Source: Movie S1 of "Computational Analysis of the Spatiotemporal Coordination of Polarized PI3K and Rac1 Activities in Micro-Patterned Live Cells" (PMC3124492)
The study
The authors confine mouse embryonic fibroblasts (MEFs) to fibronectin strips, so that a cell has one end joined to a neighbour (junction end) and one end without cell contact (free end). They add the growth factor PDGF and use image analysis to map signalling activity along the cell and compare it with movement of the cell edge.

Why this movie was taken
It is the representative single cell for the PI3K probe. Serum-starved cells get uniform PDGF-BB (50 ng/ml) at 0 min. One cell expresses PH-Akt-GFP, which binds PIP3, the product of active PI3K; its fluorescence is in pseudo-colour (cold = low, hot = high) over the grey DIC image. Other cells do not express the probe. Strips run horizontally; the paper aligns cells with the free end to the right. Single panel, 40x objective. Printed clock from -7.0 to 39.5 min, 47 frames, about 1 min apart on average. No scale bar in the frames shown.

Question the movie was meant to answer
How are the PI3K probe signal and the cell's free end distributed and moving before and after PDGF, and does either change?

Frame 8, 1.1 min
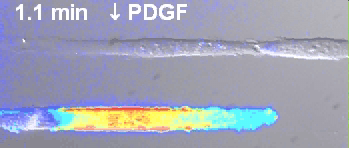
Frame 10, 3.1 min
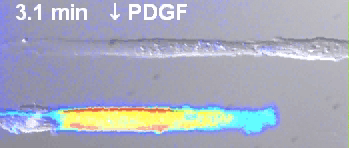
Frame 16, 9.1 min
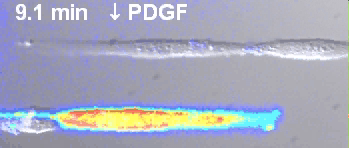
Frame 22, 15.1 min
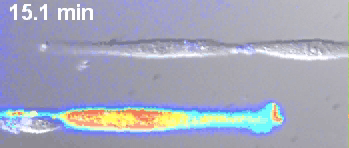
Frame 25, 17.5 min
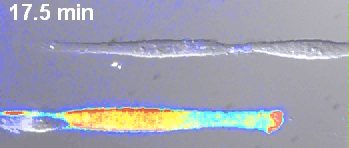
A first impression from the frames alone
Two cells facing opposite ways run a similar, similarly timed sequence: the junction draws in first and the free end extends later. Seen: over about 6-30 min the labelled cell's junction end draws toward its free end by about a cell width. On the other strip, the cell-cell contact shifts by a similar amount the opposite way, toward that cell's free end, mostly by 17.5 min. Net extension becomes visible at both free ends at about 23-25 min. Stage drift or medium flow would move both cells the same way, so the opposite motion makes them partial controls for each other. It also shows the sequence does not need probe expression. Inference: uniform PDGF may trigger an early phase of contraction or junction withdrawal and a delayed protrusive phase, with polarity set by which end lacks contact. The notes describe each cell but do not compare them this way. Limits: two cells, and soft focus hides the start of the fringe.

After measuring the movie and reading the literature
Neighbouring cells shorten differently after growth factor
After growth factor was added, one unlabelled cell (1 of 2 in this movie) quickly shortened from both ends and later regrew part of its free tip, while the labelled cell on the next strip shifted forward about ten minutes later, so the two do not share one synchronised sequence.

No vehicle or myosin-inhibited cell is available for this experiment, so cause and mechanism are untested, and the sequence repeats in 0 of 2 other movies. What follows is about two cells.

Two fibroblast chains lie on parallel strips with free ends pointing opposite ways. The first reader proposed one shared programme: the junction draws in, then the free end extends. I used a substrate mark for drift, because dust sits in the optics and misses a real jump of 8 by 9 pixels at PDGF addition. The mark is still afterwards where it is in focus; between about frames 11 and 22 the check is weak.

The opposite contact shifts are real in 2 of 2 cells. The unlabelled cell's contact, quiet for six minutes before PDGF, moves 24 px (about 10 um), half of it by 9 min. The labelled junction moves 16-22 px the other way, but half only at 19.5 min. Size agrees; timing does not.

The free ends differ more. The unlabelled cell starts with a thin lamella reaching nearly to the left border. By 17.5 min, back in focus, its tip has withdrawn 35-40 px; it then regrows a little over half. Its 'late extension' is a rebound. Tracks show its body compressed and its neighbour's near end stretched, which suggests, but does not prove, active pulling. The labelled free end never retracts. Its sustained extension after about 23 min does agree with the reader and lags its own junction, with overlap.

Both-end shortening is seen in 1 of 5 assessable cells. In S3, DIC features end near their start, but the labelled colour mask draws in 22 px and comes back, starting before PDGF; that could be probe intensity or a transient draw-in favouring the reader. In S4, junction-side features move away from the free end, and the unlabelled cell could not be judged.

The paper treats the junction as stable and normalises to it. It plots free-end position only; both representative cells in Fig. 4 dip before extending, and Fig. S4 shows varied onsets. The nearest other paper opened reports protrusion during PDGF and retraction on washout.

Conclusion: opposite contact motion is confirmed. Shared timing, and a shared course at the free ends, are not. Polarity set by the contact-free end is unsupported: late ruffles appear at the upper contact too. What remains new is one cell that shortened from both ends and partly re-spread, a modest case of familiar behaviour.

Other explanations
1. The reader's shared two-phase programme, polarity set by the contact-free end. For: opposite contact shifts (2 of 2), late extension at both free ends, front lagging rear in the labelled cell, possibly S3's transient mask shift. Against: about 10 min timing gap; the upper free end retracts first; late ruffles also at the upper contact; S4 junction moves outward; 0 of 2 movies repeat it. About 15 %.
2. Stage drift or flow. Against: substrate mark fixed in focused frames, opposite motions, non-uniform strain. Under 3 % for the main motions; the frame 7-8 jump is real and removed.
3. Focus change. Against: in-focus frames before and after show changed positions and tracks are continuous. Under 5 % for the main motions, but likely for much of the labelled free end's early +4 to +8 px.
4. Medium handling or spontaneous protrusion-retraction rather than PDGF. For: no vehicle movie, 6 min baseline, jump at addition, 1 of 5 cells. Not excluded; about 45 %.
5. Neighbour pushing. Against: its near end moves farther (-27 px) than its body (-5 to -10 px), so it is stretched. About 10 %.

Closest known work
PMC3124492 (source, opened): plots an early free-end dip then extension with wide cell-to-cell variation; no junction or unlabelled-cell measurement.

PMC4766498 (nearest other paper opened, by passages): REF52 fibroblasts under PDGF pulses; protrusion during PDGF, retraction on washout. Same ligand and edge dynamics; differs in isotropically spread cells without strips or junctions, and in retraction following removal, not addition.

Left as new: one strip cell shortening from both ends, with its contact and neighbour displaced, then partly re-spreading.

Seen only as search openings: PMC7552779, PDGF-BB stimulates global fibrin matrix contraction; PMC3773336 and PMC5988567, contact inhibition of locomotion; PMC2581916, periodic contractions in late fibroblast spreading.

Six of ten searches targeted growth-factor contraction or retraction; none returned this sequence in strip cells. The search covers only openly licensed titles and abstracts.

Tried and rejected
Dust as a drift reference: rejected, it misses the frame 7-8 jump. Faint lines left of the upper cell as strip edges: rejected, present in frames 1-9 and gone in in-focus frames 25-26. Lower junction by yellow hue: confounded by probe redistribution and focus; half-width edge used instead, with about 2 px steps. Tip-detector values at 3-9 min: not used, floating debris at x 5-15. S3 colour-mask edges and values after the 20 min gap, and several S4 tracks: unreliable as shape measures. My first draft said the labelled free end extends during, not after, its junction shift; on rechecking it overlaps but lags.

